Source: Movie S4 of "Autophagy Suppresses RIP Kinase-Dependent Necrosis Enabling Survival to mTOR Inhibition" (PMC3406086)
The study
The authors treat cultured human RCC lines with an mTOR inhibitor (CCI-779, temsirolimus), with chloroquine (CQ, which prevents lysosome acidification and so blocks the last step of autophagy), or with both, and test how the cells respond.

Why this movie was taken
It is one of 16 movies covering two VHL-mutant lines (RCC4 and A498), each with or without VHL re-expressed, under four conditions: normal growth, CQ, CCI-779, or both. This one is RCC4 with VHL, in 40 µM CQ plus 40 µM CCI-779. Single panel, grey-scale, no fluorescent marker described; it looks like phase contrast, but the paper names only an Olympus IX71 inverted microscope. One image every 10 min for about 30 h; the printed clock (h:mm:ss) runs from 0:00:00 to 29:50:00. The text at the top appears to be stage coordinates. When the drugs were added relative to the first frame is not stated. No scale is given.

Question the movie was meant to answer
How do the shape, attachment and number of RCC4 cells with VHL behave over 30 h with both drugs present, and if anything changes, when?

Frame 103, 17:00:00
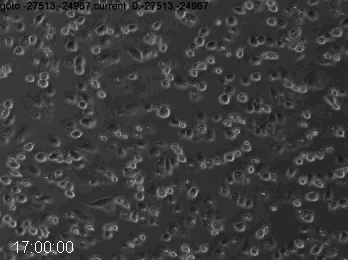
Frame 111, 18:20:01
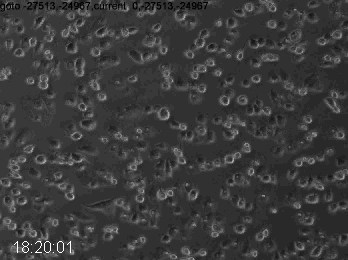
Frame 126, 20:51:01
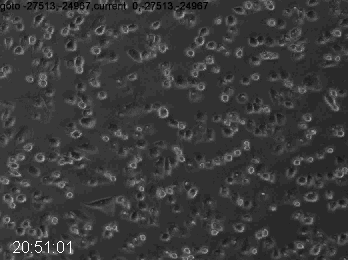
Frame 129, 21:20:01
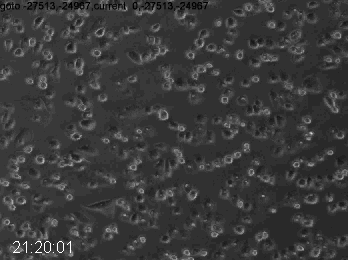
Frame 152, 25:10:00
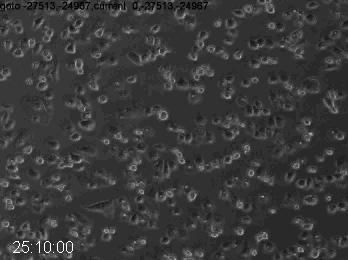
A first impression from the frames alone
A compact body slowly becomes a wedge-shaped, flatter body between about 17 and 24 h. At 15–17 h this is a compact rounded body with a small appendage. From about 18:20 it broadens, and by 23:00–24:41 it is a triangular wedge with one pointed end, one broad end and a small bright spot, a form it keeps to 29:50. The notes do not describe it, and it is the best challenge to the statement that no sustained late respreading occurs. Partial respreading by a tolerant survivor would be the most important reading. Collapse onto remaining adhesions, or swelling of two overlapping bodies, is at least as likely (inference).

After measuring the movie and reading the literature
Dark centre fills in; respreading not shown
One rounded kidney-cancer cell, joined to an older shrunken body, comes to look like a flat wedge late in the movie; the older body widens slowly beforehand, but the wedge itself appears when the dark centre turns bright within an outline that gains little, which fits slumping or collapse of dying cells better than recovery.

Three things could not be tested: whether this cell was dead, whether its membrane had ruptured, and whether it could recover after washout. The movie has no dye, marker or washout. What follows concerns 1 body in 1 movie.

RCC4 cells with VHL round up under chloroquine plus CCI-779. The question was whether one rounded body later respreads. It lies below and right of a lasting bright ring, and its look does change: between about 19 and 24 h its dark centre rises from 0 to +54 above background and the whole reads as a wedge to the end. Three of three neighbours hold still, so this is not focus or drift.

The wedge is two bodies. The broad end is an older, bright, shrunken body present by 2:30; the dark-centred cell rounds up beside it by 5-7 h. The broad end shrank to its smallest at 10 h, then widened again by 6-7 px, back to about its 4-7 h extent, by about 19 h. So some broadening is real, but most comes before the reported window. While the centre fills, edges move by 1 px at most, and area at the middle threshold drops from 207 px at f117 to 171 at f149.

Some measures point the other way. A simple footprint count rises by 45 px, above the 95th percentile of 215 rings; centre filling could cause this, but the two were not separated. Other thresholds give early growth or late slight growth. The target is also the most extreme of 215 in centre brightening, and no other displayed body clearly makes a wedge.

The surroundings favour decline: 110 of 215 rings lose more than half their contrast, and the field is nearly frozen, more so than late S8 and S16. None of the top hits shown from those two movies clearly matches, but the detector was unspecific.

I favour slow slumping and degeneration of two dying bodies, about 70% (inference). Swelling or merging is about 13%, partial respreading about 7%, tilt about 7%. The paper reports death by this drug pair, with membrane rupture 'data not shown', and Fig S1B shows one 18 h still. It also shows a minority still viable, so survival of this cell is not excluded. Recovery from near death is known, mainly once the stimulus is removed. What is left as new is one shape course of unknown cause, of low interest.

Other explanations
1. Passive swelling or merging of the two bodies as the main cause, about 13%. For: broad end re-expands 6-7 px between f61 and about f115. Against: no area gain during the fill-in. This overlaps in time with slumping and pixels cannot separate them well.

2. Partial respreading by a surviving cell, about 7%. For: the same re-expansion, and the footprint count of +45 px. Against: it only regains the f23-41 extent, comes from the older shrunken body, stops before the wedge forms, and is followed by 5-6 h of no growth at threshold 10 beyond 171-177 px. No ruffle or organised nucleus is visible, but 348x260 pixels may hide them.

3. Tilt, rolling or a slight lift out of the focal plane, about 7%. For: one plane, compressed video. Against: gradual over 5 h with still neighbours.

4. Footprint left after the cell floats off, or whole-field focus or compression artefact, about 3% together. Against: gradual change to +55 above background, unlike the ring at (263,199), lost between f75 and f78; 3 of 3 neighbours unchanged.

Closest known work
Nearest: PMC3406086 (passages and figures opened). Same movie and drugs; reports death with necrotic membrane rupture. Left as new: only the shape course of one body pair, cause untested.

PMC12528690 (passages opened): apoptotic cells leave a membrane and actin footprint within the original cell boundary. Differs: apoptosis and thin tracks, not a body losing its dark centre.

PMC10657445 (passages opened): swelling precedes NINJ1-dependent permeabilisation in regulated necrosis. Similar to the slow widening; differs in cells and stimuli, no wedge.

PMC6551708 (passages opened): necroptotic cells release HMGB1 within 10 min or over more than 100 min. Differs: reporter signal, not shape.

PMC6170572 (passages opened): cells recover after the death stimulus is removed, including biosensor-induced necroptosis. Closest to the respreading reading; no washout is described here.

Abstract openings only: PMC9622947, PMC6602333, PMC10987646.

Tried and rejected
- Frame repeats, drift, focus: rejected.
- Mask overlap against f101: unstable with threshold and neighbour contact; values in both directions, now reported.
- My first version said no edge advances in the kymograph and that the outline was fixed. That was wrong for f61-f115: the broad end's lower and right edges do advance. Corrected, and probabilities lowered.
- Detector for in-place filling: unspecific; its counts (25 in S4, 20 in S8, 37 in S16) are mixed with moving cells and clumps and are not used as rates.
- Stability run failed on file format for S8 and S16; redone.
- Searches on loss of phase contrast in lysed cells and chloroquine plus temsirolimus gave nothing on this shape change.

